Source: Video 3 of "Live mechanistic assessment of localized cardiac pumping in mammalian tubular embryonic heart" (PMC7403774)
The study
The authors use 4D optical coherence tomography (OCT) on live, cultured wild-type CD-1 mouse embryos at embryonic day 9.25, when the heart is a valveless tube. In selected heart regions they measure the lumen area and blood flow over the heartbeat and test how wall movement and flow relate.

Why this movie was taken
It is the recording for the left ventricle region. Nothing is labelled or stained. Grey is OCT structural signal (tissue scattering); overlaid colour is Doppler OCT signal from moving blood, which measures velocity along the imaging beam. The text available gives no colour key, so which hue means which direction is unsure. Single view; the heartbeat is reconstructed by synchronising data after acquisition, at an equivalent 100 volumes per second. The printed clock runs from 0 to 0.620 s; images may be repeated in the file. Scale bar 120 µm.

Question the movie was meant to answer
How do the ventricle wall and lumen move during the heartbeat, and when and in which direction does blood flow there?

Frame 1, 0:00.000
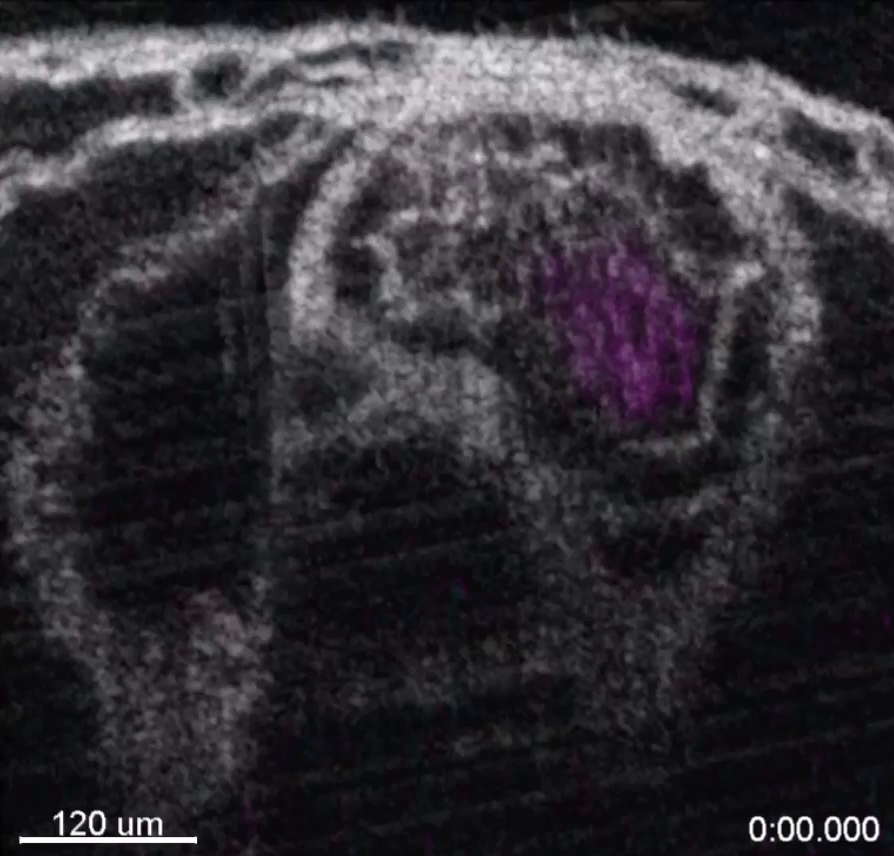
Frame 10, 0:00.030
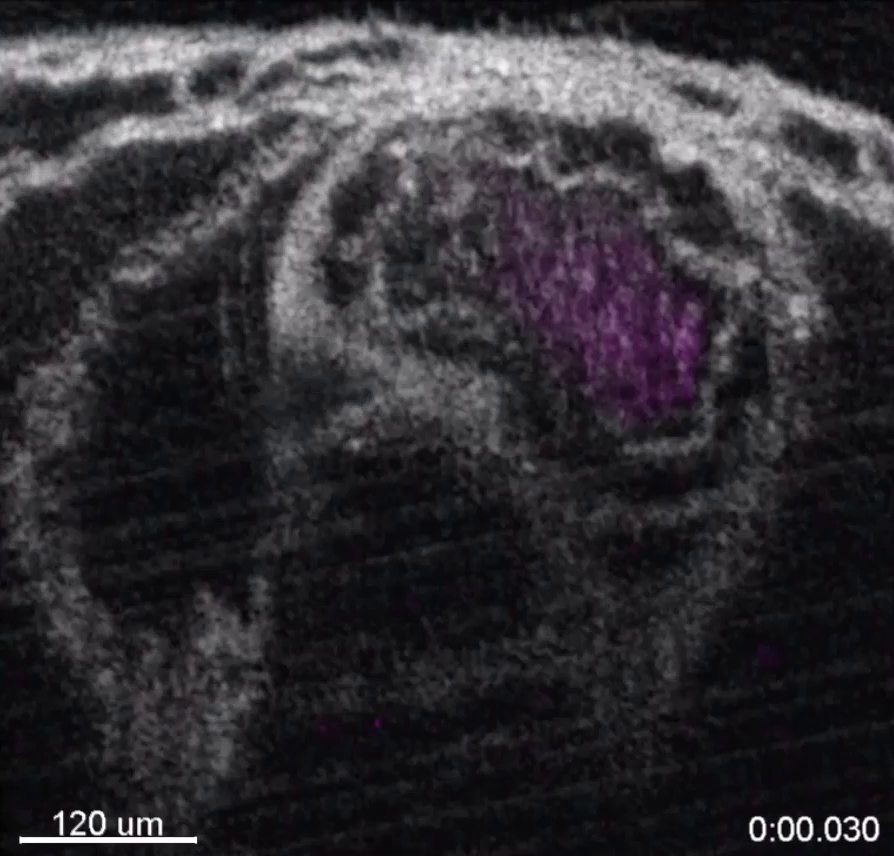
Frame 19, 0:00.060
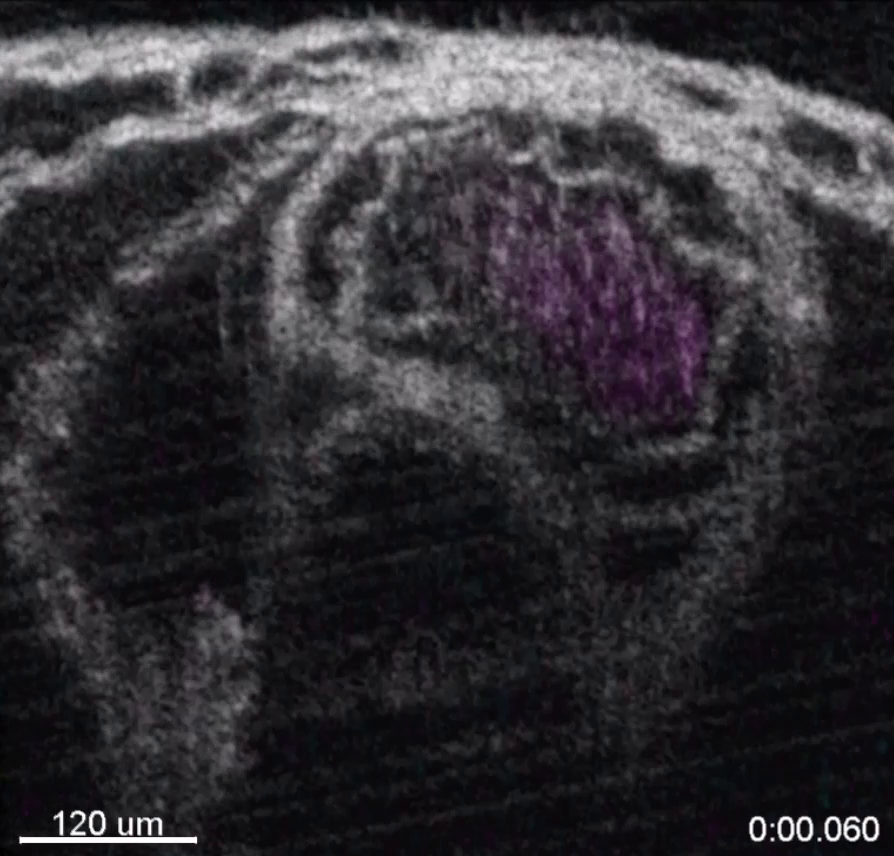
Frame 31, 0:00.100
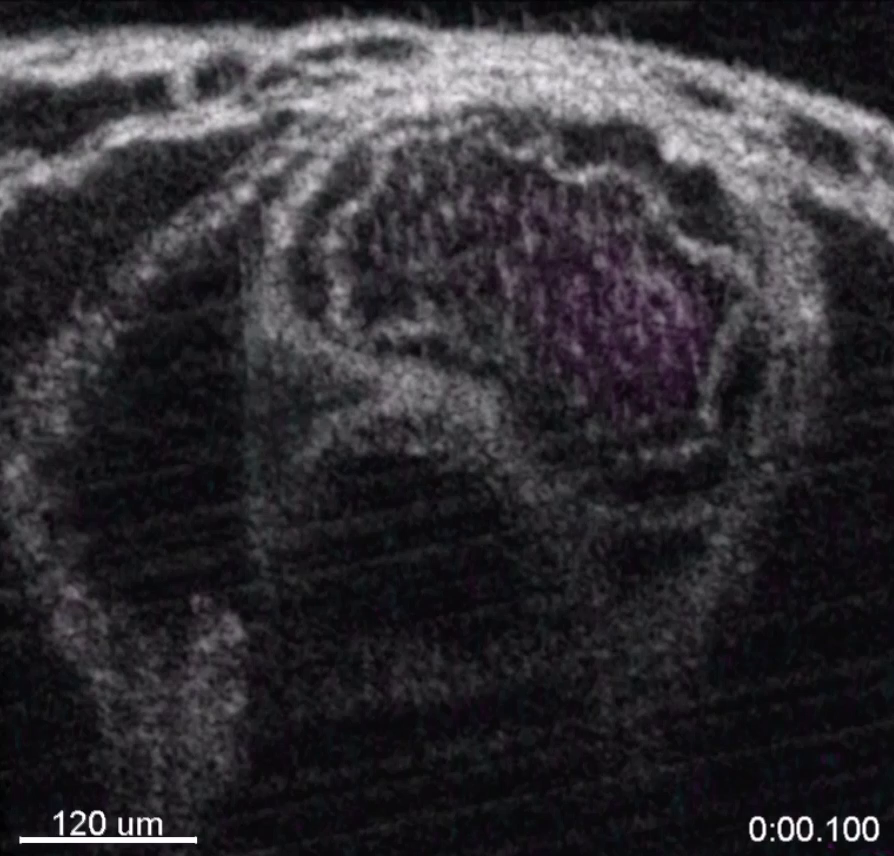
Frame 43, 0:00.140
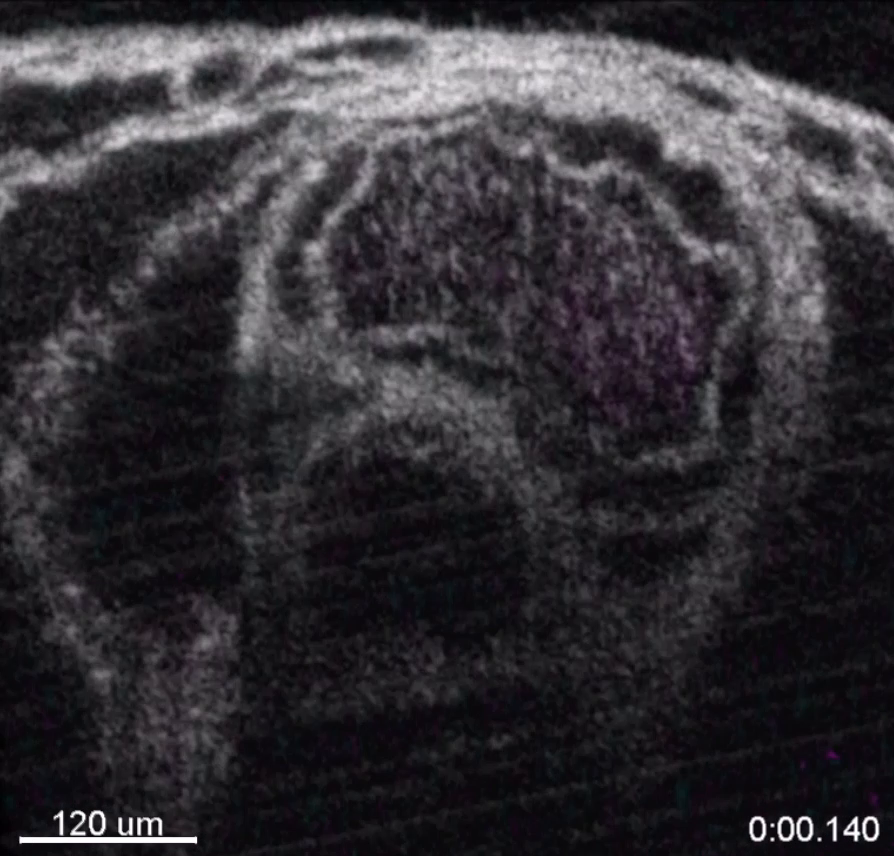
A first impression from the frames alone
Only the second inflow surge produces a counter-stream, suggesting that the ventricle switches from storage to through-flow. Seen: the first surge (0 to about 0.14 s) has strong single-sign inflow and a quickly expanding free wall, with no opposite stream. The second surge (from about 0.29 s) also lacks one at first. A distinct opposite-sign stream forms beside the free wall only at about 0.38-0.40 s, when that wall stops expanding. Inference: early blood is stored by the yielding wall. Once the wall stops yielding, blood must turn and leave, or recirculate. An outlet that is closed early and opens at this moment would give a valveless heart functional gating. A simple filled chamber with a passive vortex is the main alternative.

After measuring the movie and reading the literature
Outgoing blood stream appears late in ventricle filling
In one recorded beat of one mouse embryo, no outgoing stream was visible in the valveless left ventricle during the first inflow surge; it appeared late in the second, about 20-30 ms before the chamber was largest, and whether a downstream gate or blood storage causes this is untested.

First, what is missing. Showing that this ventricle stores blood and that an outlet then opens needs chamber volume, inlet flux and outlet lumen on one clock, plus neighbouring planes. None can be had from these files. The cause of the late stream is therefore untested.

What is seen is clear but narrow: one beat, one plane, one embryo. The first inflow surge is strongest at 0.00-0.01 s and fades by 0.14 s; the left pocket stays within background noise. Inflow rises again from about 0.29 s. An opposite stream emerges at 0.37-0.38 s and covers about 17,000 pixels by 0.42 s. The same measurement detects the reported later retrograde flow. The paper labels the stream as flow out of the ventricle.

The reader's timing needs correction. The free wall does not stop at onset: its endocardium turns at 0.39 s and lumen area peaks at 0.40 s. The inlet-side wall does turn at about onset.

Storage is possible, not shown. From values read by eye off Figs 7 and 8, a pocket of about 51 micrometres could hold all early inflow, but I did not measure the pocket. After 0.40 s, flow continues while area falls, so blood is not being stored near L3. Against a sharp switch, the required length is already 121 micrometres at 0.29-0.37 s, before any outgoing colour. Outflow may begin earlier, hidden by beam angle or display.

Gating is only suggested. Right-ventricle and outflow-tract planes close for about half the beat, in one other embryo each with unaligned clocks. Against it, the right-ventricle plane first carries retrograde flow after opening, and in Video 1 a weak late stream precedes strong ejection by about 0.16 s. Video 1 repeats the late opposite stream (2 of 2 testable recordings), but its inflow is one plateau, so the 'second surge only' pattern holds in 1 of 2.

The likeliest explanation, about 75%, is ordinary two-phase filling merging into ejection. The source plots both flow maxima and attributes the second to suction, not to the inlet contraction that I infer; a review gives the atrium under 10% of filling in early chick. The nearest independent work describes the chick outflow tract as an effective valve permitting filling, and passive then active inflow peaks are known in chick. What remains new is only the measured onset time of the outgoing stream. Interest is low.

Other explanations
Probabilities overlap where marked as contributors. (1) Closed recirculating vortex as main cause, about 10%. For: one plane, opposite signs side by side, no outlet flux on this clock. Against: the paper's label and net forward flow of about 20 nL/s at L2 just after area begins to fall. (2) Earlier outflow hidden by display or beam angle, contributor, about 35%. For: colour is black near zero and only the axial component is seen; published L2 forward flow of 5-7 nL/s at 0.03-0.10 s gives no cyan; the storage account fails from 0.29 s, before cyan appears. Against: early storage is sufficient on paper. (3) Outlet opening sets the onset, contributor, about 20%. For: RV plane closed 0-0.15 s and after 0.42 s, outflow-tract plane closed over half the beat (1 embryo each, unaligned clocks). Against: the RV plane first carries retrograde flow after opening, 0.16-0.27 s, and in Video 1 the weak late stream precedes strong ejection by about 0.16 s or more. (4) Wall-motion or synchronisation artefact, about 3%: signal is confined to lumen, smooth over more than 10 images, absent from background.

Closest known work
Nearest: PMC7403774 (source; opened): same beat, both flow maxima and the outgoing stream plotted or labelled. Left as new: only the measured onset of the outgoing stream (0.37-0.38 s) relative to the first surge, peak area and inlet-wall motion. Nearest independent: PMC3402486 (opened, passages): chick HH18 outflow tract closed about half the cycle, acting 'as an effective valve, ensuring sufficient ventricular filling time while preventing backflow'; same gating idea, other species and segment, no left-ventricular counter-stream. PMC6527763 (opened, passages): chick AV Doppler with passive then active inflow peaks; same two-surge form, later stage, no intraventricular map. PMC6463132 (opened, passages): lumen closure by active contraction, mainly suction filling, under 10% of filling by the atrium at chick stage 12, which counts against an atrial driver at early stages; cautions against 'valve-like'. PMC7712379 (opened, passages): E9.0 mouse retrograde flows; this sequence not in passages read. PMC5709407 (opened, passages): later mouse stages, not the same phenomenon.

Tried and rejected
Fixed left-pocket box: tissue entered it, so a search region with background comparison replaced it. Faint green tinge at 0.03-0.05 s in the left lumen: within noise. 'The wall stops expanding at onset': rejected. Storage accounting as a timer of onset: came out against, because required length doubles from 0.29 s, before cyan. Two surges in Video 1: not found. Video 1 background box: unusable before 0.30 s because it includes real flow. First script failed on an import; outer-wall track was cut off in the output and is not used. Deep cyan below the ventricle, rising from about 0.38-0.40 s, was not identified; it could be another vessel or chamber. Tests that could not be run: aligned outflow-tract lumen, neighbouring planes, chamber volume.

